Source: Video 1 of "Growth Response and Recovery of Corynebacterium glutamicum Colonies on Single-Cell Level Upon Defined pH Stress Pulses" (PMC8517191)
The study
The authors grow the bacterium Corynebacterium glutamicum (wild type ATCC 13032) in microfluidic monolayer chambers (80 × 90 µm, 750 nm high) at 30°C under constant perfusion. They switch the medium to an acidic or alkaline pH for a defined time, then back to pH 7, and follow colonies and single cells.

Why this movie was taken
It is the example of a 2 h pulse of pH 5, filmed before, during and after the pulse. By the general protocol, cells first spend 4 h at pH 7, then get the pulse, then pH 7 medium again; the frames shown do not mark the switches, and it is not stated that the printed clock starts with the 4 h adaptation. Phase contrast, 100× oil objective, no fluorescent marker; cells are dark. Single panel. Images were taken every 10 min; the printed clock, apparently h:min, runs from 00:00 to 16:50. Scale bar 10 µm.

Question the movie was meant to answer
How do the growth and division of individual cells and of the colony compare before, during and after a 2 h pH 5 pulse?

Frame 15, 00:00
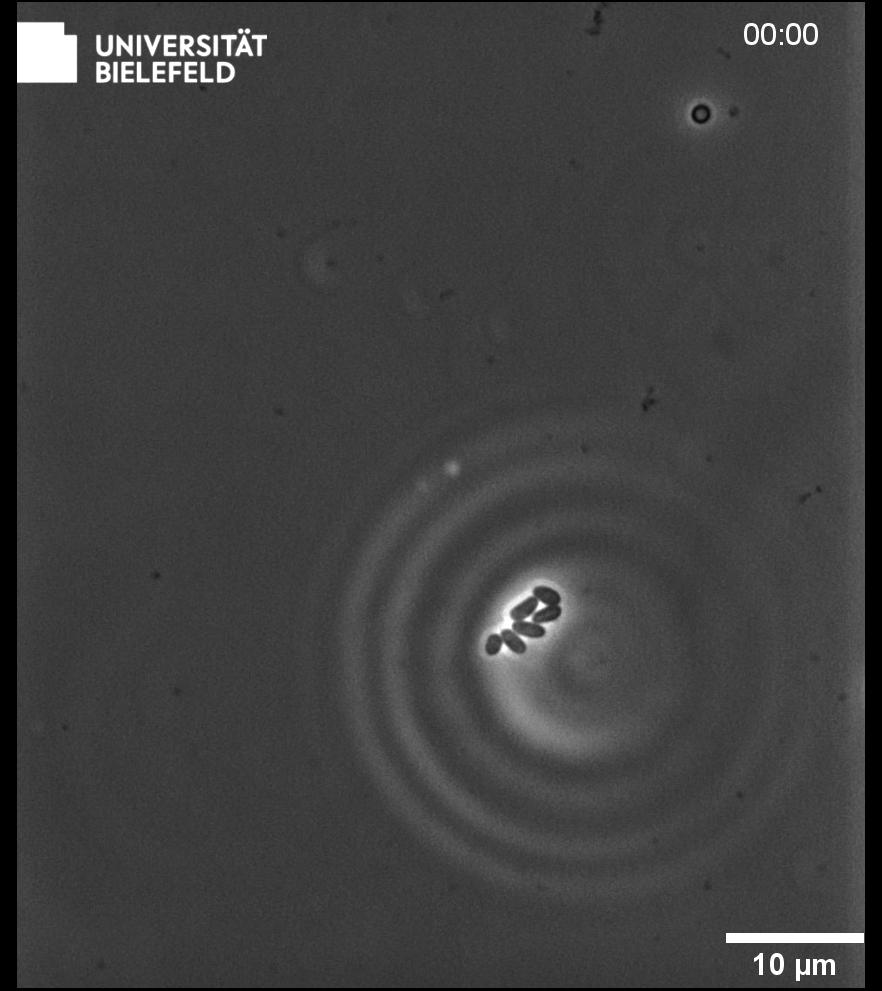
A microcolony of *Corynebacterium glutamicum* is at the start of its expansion in a chamber so shallow that the cells should spread as a single layer. Constant perfusion supplies nutrients and carries away waste, so medium pH can be changed without starving the cells.

In other work, this rod inserts new wall at its poles, organised by DivIVA, rather than along its sides. After the septum forms, the outer envelope tears abruptly and the daughters snap into a V. It also holds its cytoplasm near pH 7.5 across roughly pH 6 to 9 outside, using respiratory proton pumping, the F1Fo-ATPase and potassium uptake. A pH 5 pulse goes beyond that range, so the test is whether growth and division slow or stop, and whether every cell recovers.

Six short rods, mostly about 2 to 2.5 µm long, touch in an angled chain and cluster. Those angles fit snapping division, and the group is probably one or a few recent lineages. Their uniformly dark bodies indicate dense, intact cytoplasm, with no obvious swelling or lysis. The cells are presumably in pH 7 medium, but one frame cannot show whether they are already growing, so this is the baseline.

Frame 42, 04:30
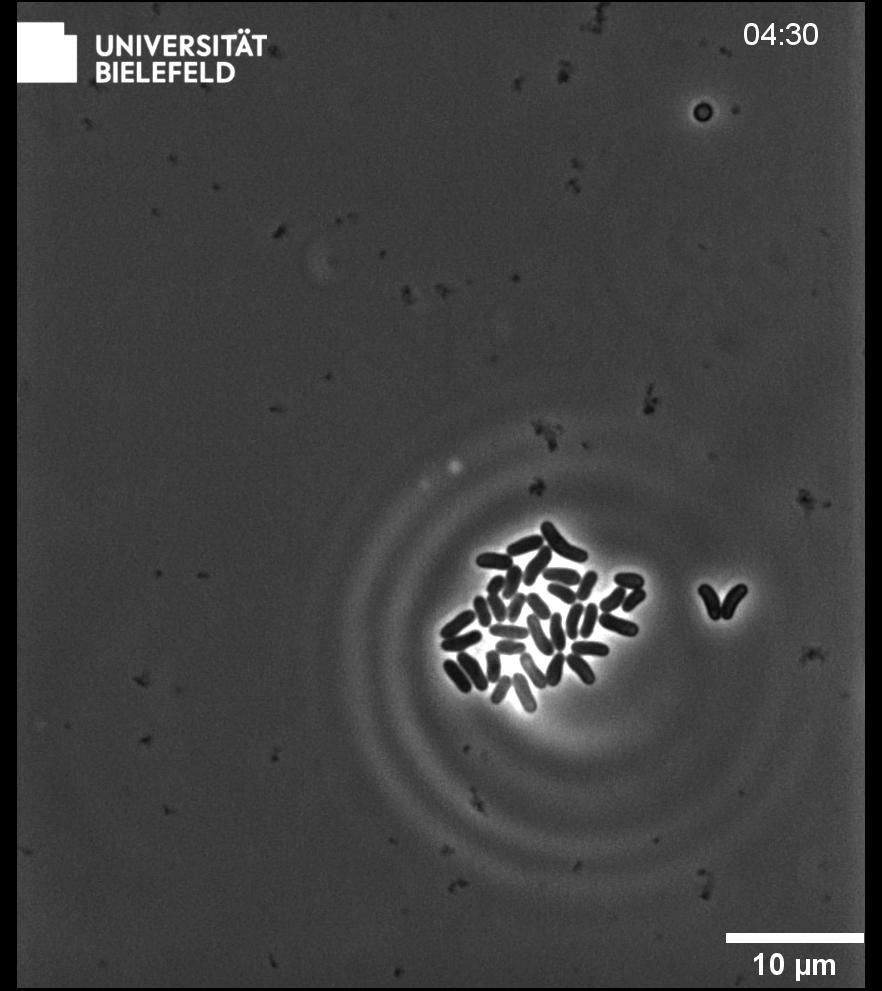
The colony grows and divides steadily, then stops adding biomass at about 04:10, as expected if pH 7 medium first keeps proton motive force, ATP supply and wall synthesis intact and acid arrives near 04:00. The six founders first lengthen without an increase in number, divide from 01:00 onward, roughly double by 01:30, and reach about 36 cells by 04:30. Total cell area rises from about 11 to 75 µm² by 04:00, a doubling in about 1.5 h, and is then flat through 04:30. Daughters repeatedly lie at sharp angles, supporting snapping division, and growing neighbours push the chain outward into a loose single layer.

A V-shaped pair stands apart from the colony from 03:30. It probably broke off as its mother divided, because two rods project from the rim at 03:20 and another detached rod lies between rim and pair at 03:30. Both cells of the pair lengthen until about 04:00, so they grow without neighbours too, and then they stop with the colony.

Paler cells at one edge are probably an optical effect of the chamber there, since they keep their outlines and lengthen from 02:20 to 03:00.

One rod still separates into two between 04:20 and 04:30, although no area is added. A cell that has already built its septum can apparently finish separating after elongation has ceased.

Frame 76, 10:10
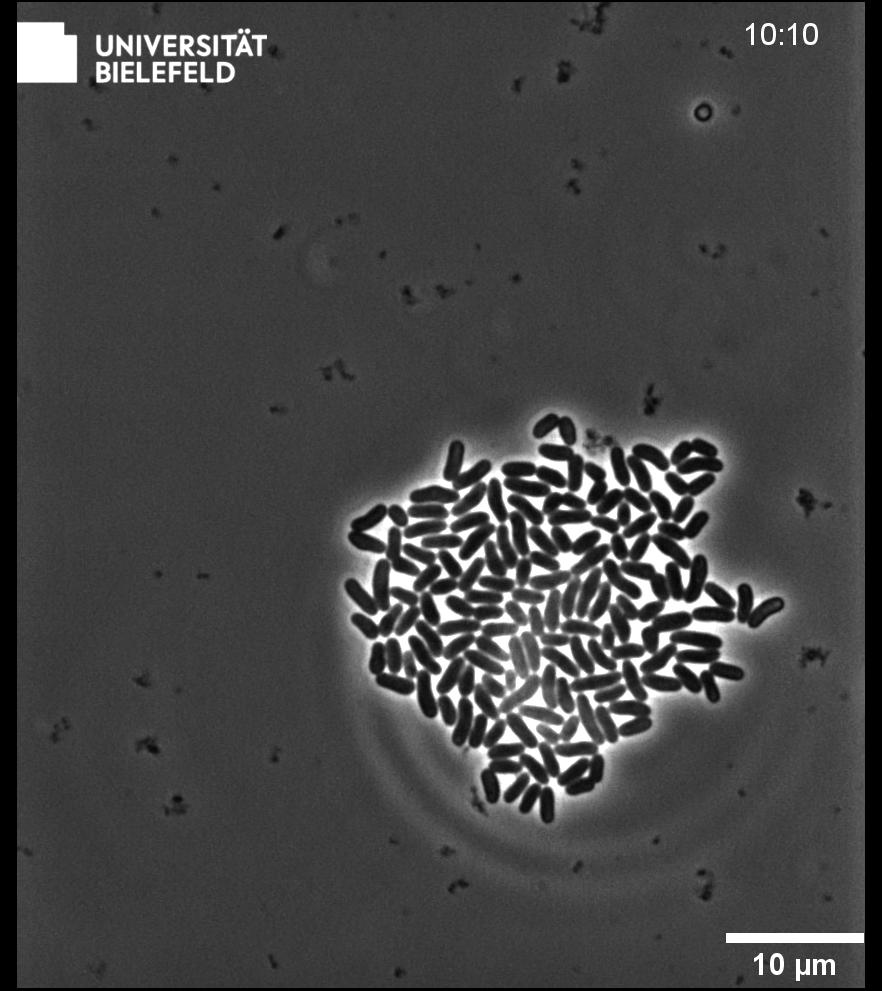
The colony stays arrested until about 06:00, then restarts gradually and unevenly. Cell area is flat from 04:10 to 06:00, with no net lengthening. In the companion movie of a 6 h pulse, growth also stops near 04:10 but stays stopped until after 10:00, so the acid here probably spans about 04:00 to 06:00. In other work, the cytoplasm acidifies below external pH 6 while proton motive force persists to about pH 4.5 [PMC2807442], so a fallen internal pH is a likelier cause than energy collapse.

The first division follows by 06:10, and many cells visibly lengthen by 06:40. The colony nevertheless needs about two hours to regain full pace: area doubling takes about 3.7 h just after 06:20, 2.1 h after 07:20 and 1.4 to 1.5 h from about 08:00. By 10:10 there are roughly 160 to 180 cells.

Not every cell recovers. The isolated pair never lengthens or divides. One member loses density and shrinks at 05:20, darkens again by 06:30, yet stays arrested, and the other turns pale inside from about 08:50 as the colony reaches them. A rod on the colony rim stays near 2.7 µm until 09:30, then disappears, probably detached. A short interior rod shrinks from about 2.4 to 1.8 µm and turns pale near 09:20. Persistent failure therefore affects single cells among dividing neighbours, whereas the fixed group of pale cells remains an optical effect.

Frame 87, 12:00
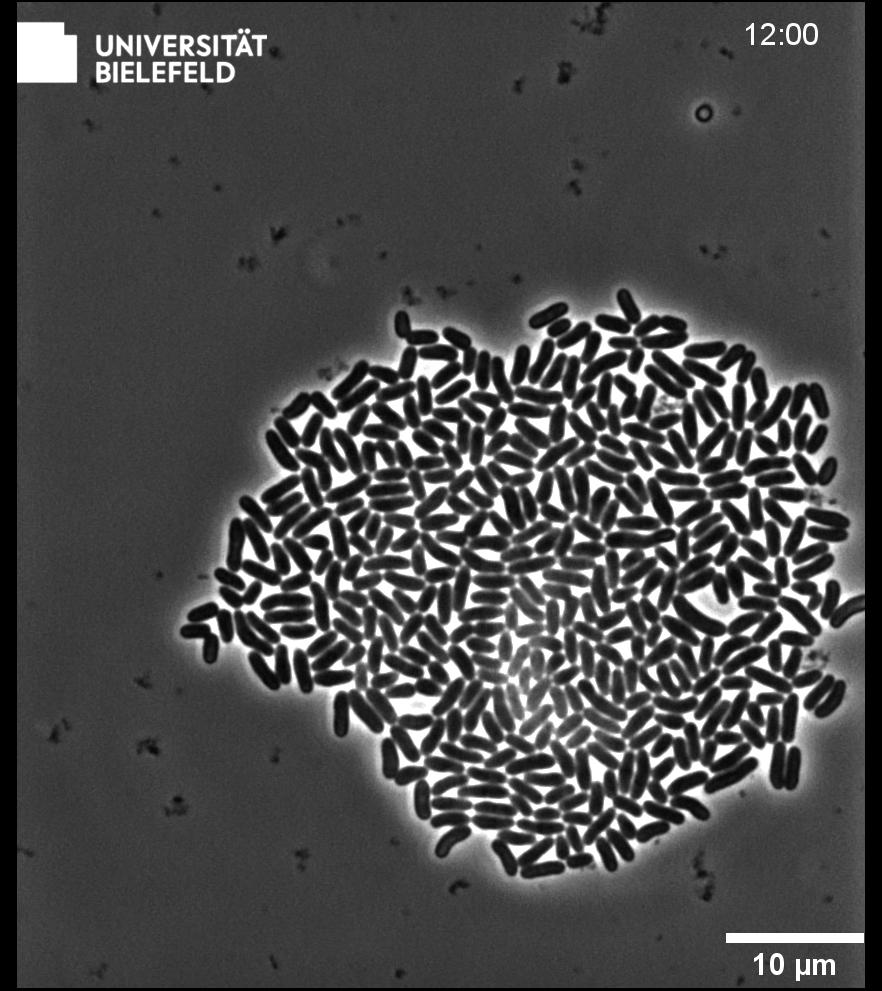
The colony is now in sustained fast growth, so most lineages have repaired whatever the acid disturbed. Between 10:10 and 12:00 its area and cell number rise about 2.2- to 2.5-fold, to roughly 400 or more cells, a doubling in about 1.4 to 1.5 h, which matches the pre-pulse pace of about 1.5 h. At this rate the pulse cost the colony nearly 3 h: 2 h of arrest and almost another hour through the slow restart.

Cells throughout the layer contribute: interior cells push the rim outward and close the notches between clusters, while V-shaped pairs keep appearing. Perfusion therefore probably still feeds the centre.

The formerly isolated pair does not share in this. Six hours after the acid, both cells are still undivided and no longer, the outer one pale within a dark outline, and advancing neighbours carry them to the imaged edge by 12:00. The small pale interior rod also persists undivided.

Another cell fails later. It lengthens from about 3.6 µm at 10:10 to about 5 µm by 11:30, past the length at which neighbours divide, and then stalls with a sharply outlined, paler tip. Because it was born only around 09:00 and grew well, acid did not arrest it directly.

The fixed pale patch stays in place as cells move through it, strengthening the optical explanation. Cells now reach the imaged edge, so later counts will be underestimates.

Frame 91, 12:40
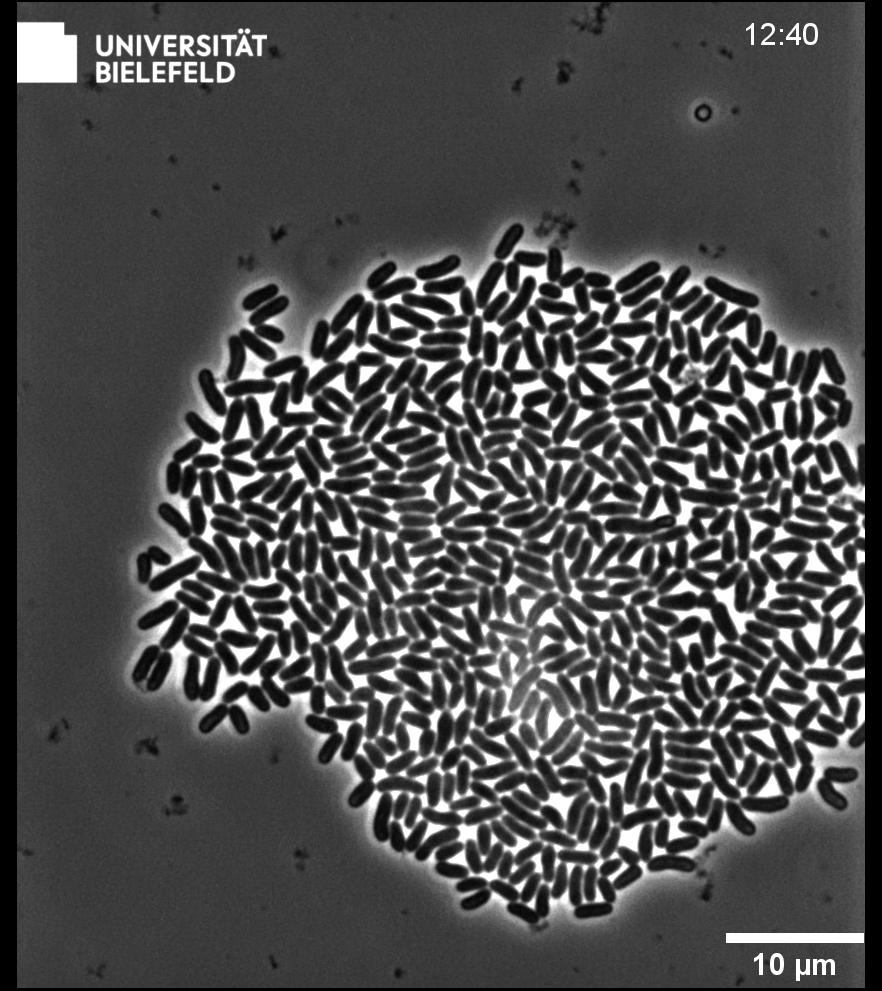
The colony keeps growing exponentially, but at least one cell does not share in it. Colony area rises by about a third in 40 min, even with some cells beyond the imaged edge, fitting the earlier doubling time of about 1.5 h. At the rim, one long cell gives way within 10 min to a V-shaped pair, consistent with snapping division. Inside, the curved cell beside the gap lengthens until 12:30; by 12:40 the gap has closed and the cell is no longer recognisable as one rod, so it has probably divided.

Nearby, the rod that stalled around 11:30 stays about 5 µm long throughout, undivided, with its paler, sharply outlined tip. The tip could be a dead compartment, a small daughter that failed to separate, or an overlapping remnant. This rod was growing three to five hours after the acid, so direct acid arrest is unlikely, although damage inherited from an exposed ancestor is not excluded. It therefore differs from the cells that never resumed growth after the pulse.

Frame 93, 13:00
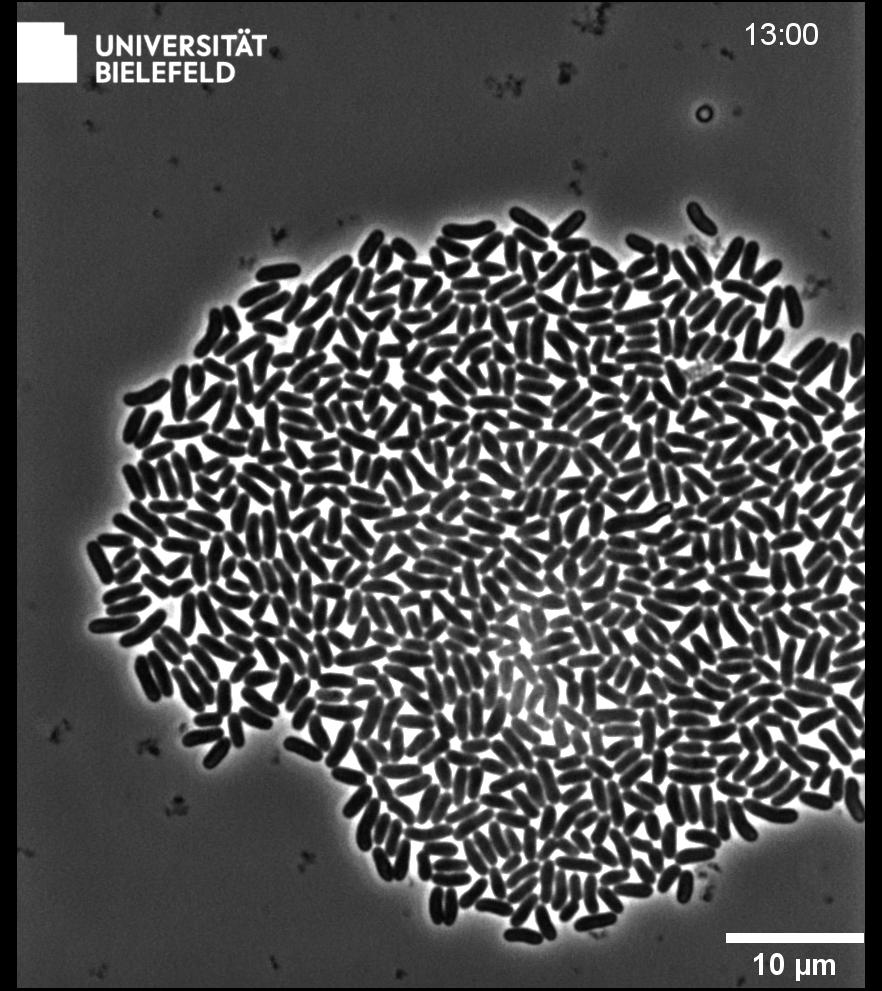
The colony keeps growing at its recovered pace, and growth pressure is now released unevenly along the rim. The area covered rises by roughly 15% in 20 min, consistent with a doubling time near 1.5 h. The flank carrying a V-shaped pair hardly moves by 12:50, then advances about 3 µm by 13:00, while the rim just beside it has already moved earlier. Cells elongating at their poles probably push until their packed neighbours slip, so local advance comes in steps even if each cell grows smoothly. The loose cluster at one corner is overtaken and merges with the main layer, whereas the deeper notch remains.

The roughly 5 µm rod still has not visibly lengthened or divided, so arrest remains plausible. Its tip is now bent off the main axis and still shows a paler centre inside a dark outline, so a dead compartment, incomplete separation of a small daughter and an overlapping cell all remain possible. Elsewhere most cells remain short and dark, with no new sign of damage.

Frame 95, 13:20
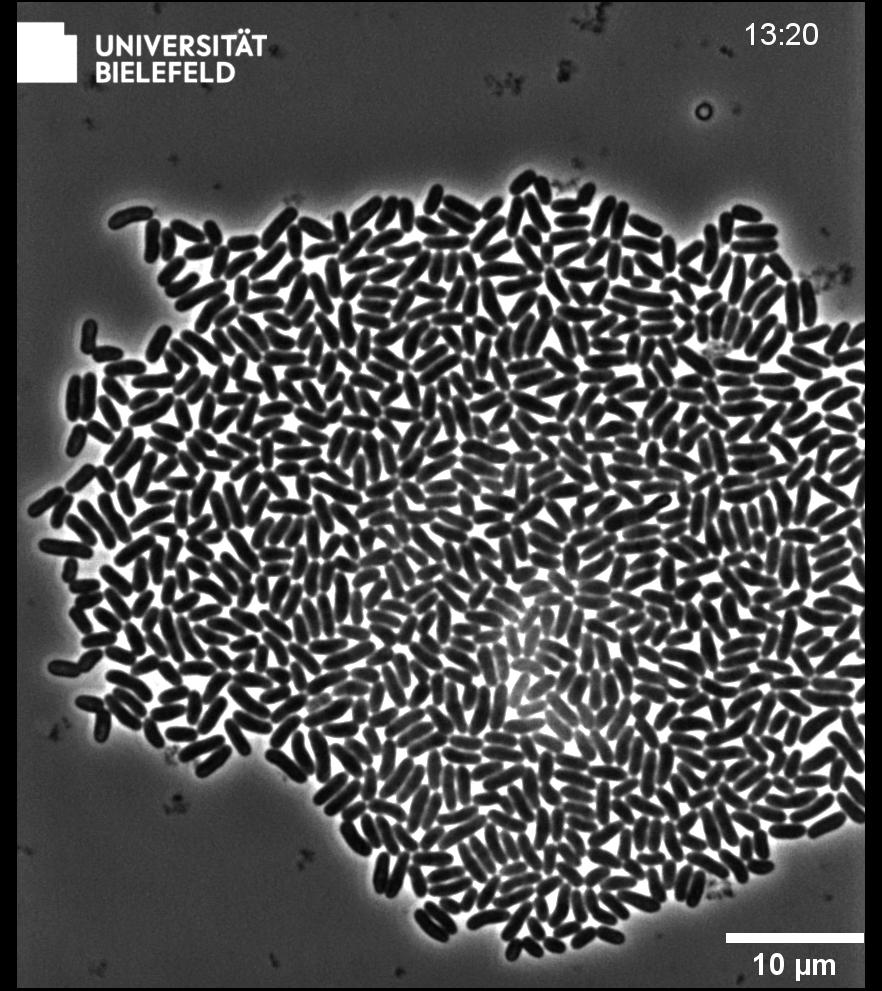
The colony keeps its recovered growth rate, and the new biomass pushes outward mainly where the least colony blocks the way. The covered area rises by roughly 15% in 20 min, again fitting a doubling time near 1.5 h. One flank advances about 4 µm and a corner swings out into a spur, mostly after 13:10, while the opposite lower rim moves only about 1 µm. Interior cells barely shift, as expected if displacement from many growing cells adds up toward the edge. That flank also loosens: small groups separate by 13:10, and by 13:20 several sharply bent pairs line it, consistent with snapping divisions that help prise rim cells apart, although not every pair can be traced to one mother.

The roughly 5 µm rod remains undivided and no longer, about 80 min after 12:00. Its neighbours have nearly doubled in that time, so growth arrest is now better supported than slow division. Whether acid caused it remains unknown.

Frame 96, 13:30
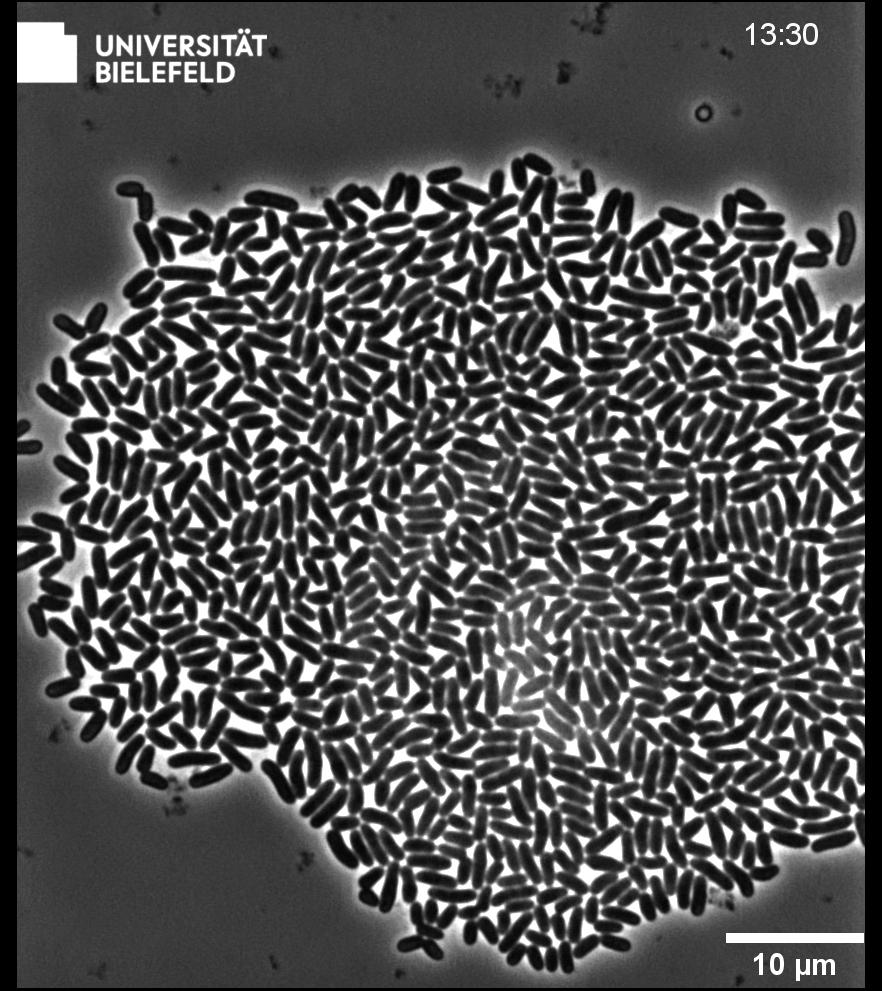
The colony keeps growing, and a division seen directly shows how its rim opens up. At 13:20 the cell at the tip of the corner spur is a single rod about 3 µm long with a slight bend; by 13:30 a sharply angled pair of shorter cells sits in its place. With no intermediate in a 10 min step, this fits the abrupt tearing of the outer envelope known for this species, followed by snapping.

Growth pressure also fills the notch beneath the spur, which had persisted until now: cells on both sides close in until only a shallow bay remains. The flank alongside advances about 2 µm and its outermost cells reach the imaged edge, so counts miss cells on this side too. The upper rim moves 1 to 1.5 µm, the lower rim hardly at all, and central cells barely shift, so outward displacement remains uneven.

The roughly 5 µm rod is still undivided and no longer, 90 min after 12:00, about one doubling time, further supporting arrest.

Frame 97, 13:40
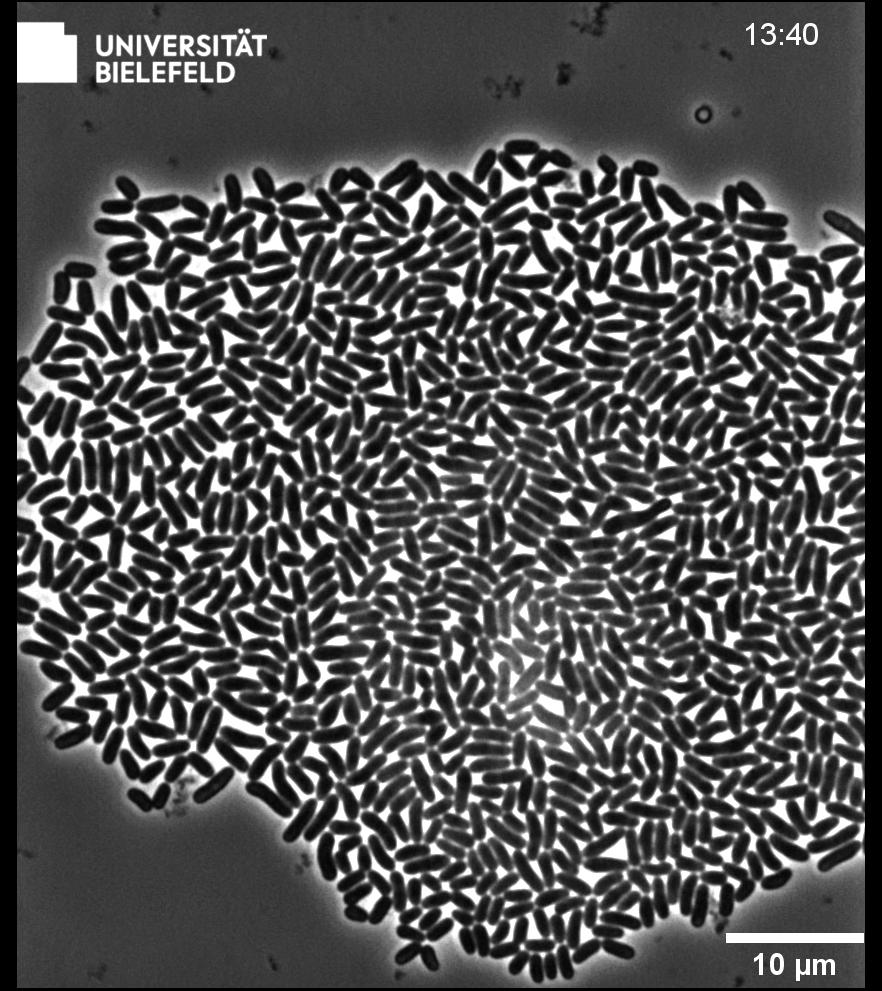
The whole layer is still growing, and the way cells are displaced shows that growth occurs throughout it rather than only at the rim. Cells around the roughly 5 µm rod barely move, those partway toward the free flank shift about 1.5 µm, and those at the flank move 2 to 3 µm, while order within local stacks is largely kept. Each dividing cell adds a little length, so the push accumulates with distance from the nearly still region. The lower rim again hardly advances.

The flank now closes the gap to the cells that had entered from beyond the imaged edge and meets that edge along much of its length. Area within the frame will therefore increasingly understate growth. At the opposite upper corner, a recess also fills.

The roughly 5 µm rod remains undivided and no longer after 100 min, slightly over one doubling time. Other cells stay short and dark, so arrest still looks like an exception, of unknown cause.

